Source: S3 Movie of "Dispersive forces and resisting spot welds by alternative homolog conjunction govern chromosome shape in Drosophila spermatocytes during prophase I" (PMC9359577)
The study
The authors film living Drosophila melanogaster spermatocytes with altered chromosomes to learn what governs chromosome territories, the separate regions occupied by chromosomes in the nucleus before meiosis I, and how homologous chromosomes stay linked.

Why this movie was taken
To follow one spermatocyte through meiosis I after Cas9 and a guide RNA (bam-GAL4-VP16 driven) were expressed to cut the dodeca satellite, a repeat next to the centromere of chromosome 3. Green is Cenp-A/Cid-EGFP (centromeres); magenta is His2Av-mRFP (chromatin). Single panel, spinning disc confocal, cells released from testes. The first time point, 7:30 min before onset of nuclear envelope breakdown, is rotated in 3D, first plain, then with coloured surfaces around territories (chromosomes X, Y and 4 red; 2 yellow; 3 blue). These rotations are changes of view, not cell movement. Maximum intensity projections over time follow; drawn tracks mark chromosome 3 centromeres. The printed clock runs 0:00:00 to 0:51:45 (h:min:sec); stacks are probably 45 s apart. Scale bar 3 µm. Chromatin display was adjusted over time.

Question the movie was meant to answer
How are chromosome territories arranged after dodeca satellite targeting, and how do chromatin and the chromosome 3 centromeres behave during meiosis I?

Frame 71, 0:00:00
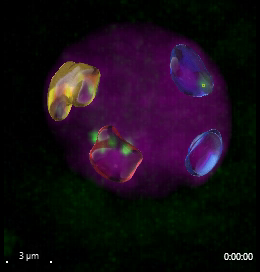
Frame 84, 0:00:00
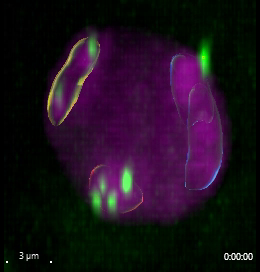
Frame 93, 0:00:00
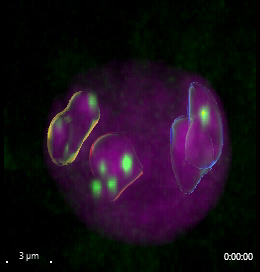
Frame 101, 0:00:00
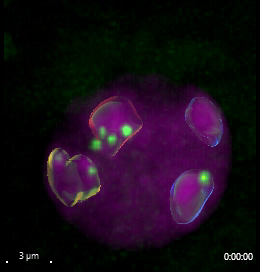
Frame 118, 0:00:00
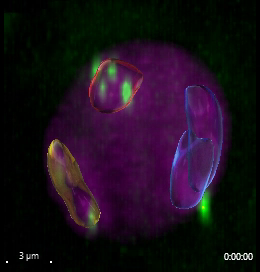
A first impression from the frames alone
Chromosome 3 fills two territories of similar size, and only one has a visible centromere. In the 3D turns one chromosome 3 surface keeps the single Cenp-A focus at its margin, while the other has none from any angle. If the homologs had simply separated, each territory should carry a centromere. The best fit is paired left arms in one and paired right arms in the other, so a paired autosomal arm may form and hold a peripheral territory without a centromere of its own. That would place territory formation and homolog conjunction in the arms, with pericentromeric continuity only holding the two arms in one territory. The arm identities are inferred, and the territory identities rest on the authors' surfaces.

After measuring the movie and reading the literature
Cut chromosome 3 forms a centromere-free second territory
In one filmed fly spermatocyte whose chromosome 3 was cut beside the centromere, the chromosome pair fills two nuclear compartments of similar size with both centromeres beside only one of them, as the authors designed for and reported.

The arm identities were not tested and cannot be from these movies, and the pattern is irregular: one mass with a centromere and one without is seen in 1 of 2 targeted cells filmed, plus one still of a third. The observation in this cell is real, and it is already in print.

The authors' blue surfaces could mislead, so I used the plain turn. It is a rigid rotation, which allows an upper-bound 3D volume from all angles. Two chr3 masses appear in it without any surface, the smaller 0.77 to 0.88 of the larger by volume. The single Cenp-A focus lies about 0.3 to 0.7 um from one mass and about 4 um from the other. Green in the far mass reaches only 6 levels. When I added artificial dots there, ones about 0.3 as bright as the dimmest real centromere came back at 15 to 19. A dimmer one is not excluded.

The focus beside the near mass holds both chr3 centromeres: it splits in two at about six minutes while the far mass stays empty. Its brightness, 2.4 to 3.4 times a chr2 centromere, agrees but is not decisive, because an XY4 focus is as bright. This argues against one homolog per territory. The masses later join into one bi-lobed body, so they were still linked.

Other measurements limit the reading. In the second targeted cell (S2) neither mass has a detected focus, with the caveat that dim green is clipped. The control chr3 territory is single but already dumbbell-shaped.

The best account is that breaks in dodeca, right of the centromere, let the paired right arms form a territory while both centromeres stayed with the left arms. The cut position and guide controls and the separate territories of compound 3L and 3R support it. Tangled repair, which the authors propose, may blur the split. The reader's further step, conjunction in the arms, rests in the paper on translocations and conjunction-protein dots, not on this movie.

The paper predicted and reported this, plotted the spacing and printed this very cell with the centromere at 3a and none at 3b. A 2024 review says one sub-territory almost always lacked a centromere. What I add is technical: a size ratio and a tested limit on a hidden centromere in one cell.

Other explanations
Homologs separated, one per territory: 3%. Two dots emerge from one focus beside one mass and none from the other.
Dim or hidden centromere in the far mass: 3%. Excluded down to about 0.3 of the dimmest real focus, not below.
Tangled repair with arms partly mixed, rather than clean 3L and 3R masses: about 20% as the main account, and probably a partial component anyway.
Far mass belongs to another chromosome: 2%. It joins the chr3 body, and chr2 and XY4 are accounted for.
Surface-drawing artefact: rejected. Both masses appear without surfaces and in the still in S1 Text Fig A.

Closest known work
Nearest: PMC9359577 (source; opened): same cell, same observation, same 3R versus centromere-3L reading. What differs here: a volume ratio and a tested limit on a hidden centromere.
PMC10942038 (2024 review; opened): states that one of the two chr3 sub-territories almost always lacked a centromere, as expected for the position of dodeca, and that both kept maximal spacing. This is the finding in print.
PMC8559962 (2021, same laboratory; keyword passage opened): background; no centromere-free territory in the passage read.
PMC6538143 and PMC9612826 (search abstracts only): conjunction proteins.
Nothing biological is left as new.

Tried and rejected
Blue-surface segmentation failed. The first detection limit (one tenth of a real focus) was replaced by the injection test, about 0.3. Focus brightness as sole proof of two centromeres was dropped, since an XY4 focus is as bright. A rigid 2D check of the far-mass region gave 24-37 green levels, limited by projected background, so it is less sensitive than the 3D bound. Homolog separation and a drawing artefact were rejected.

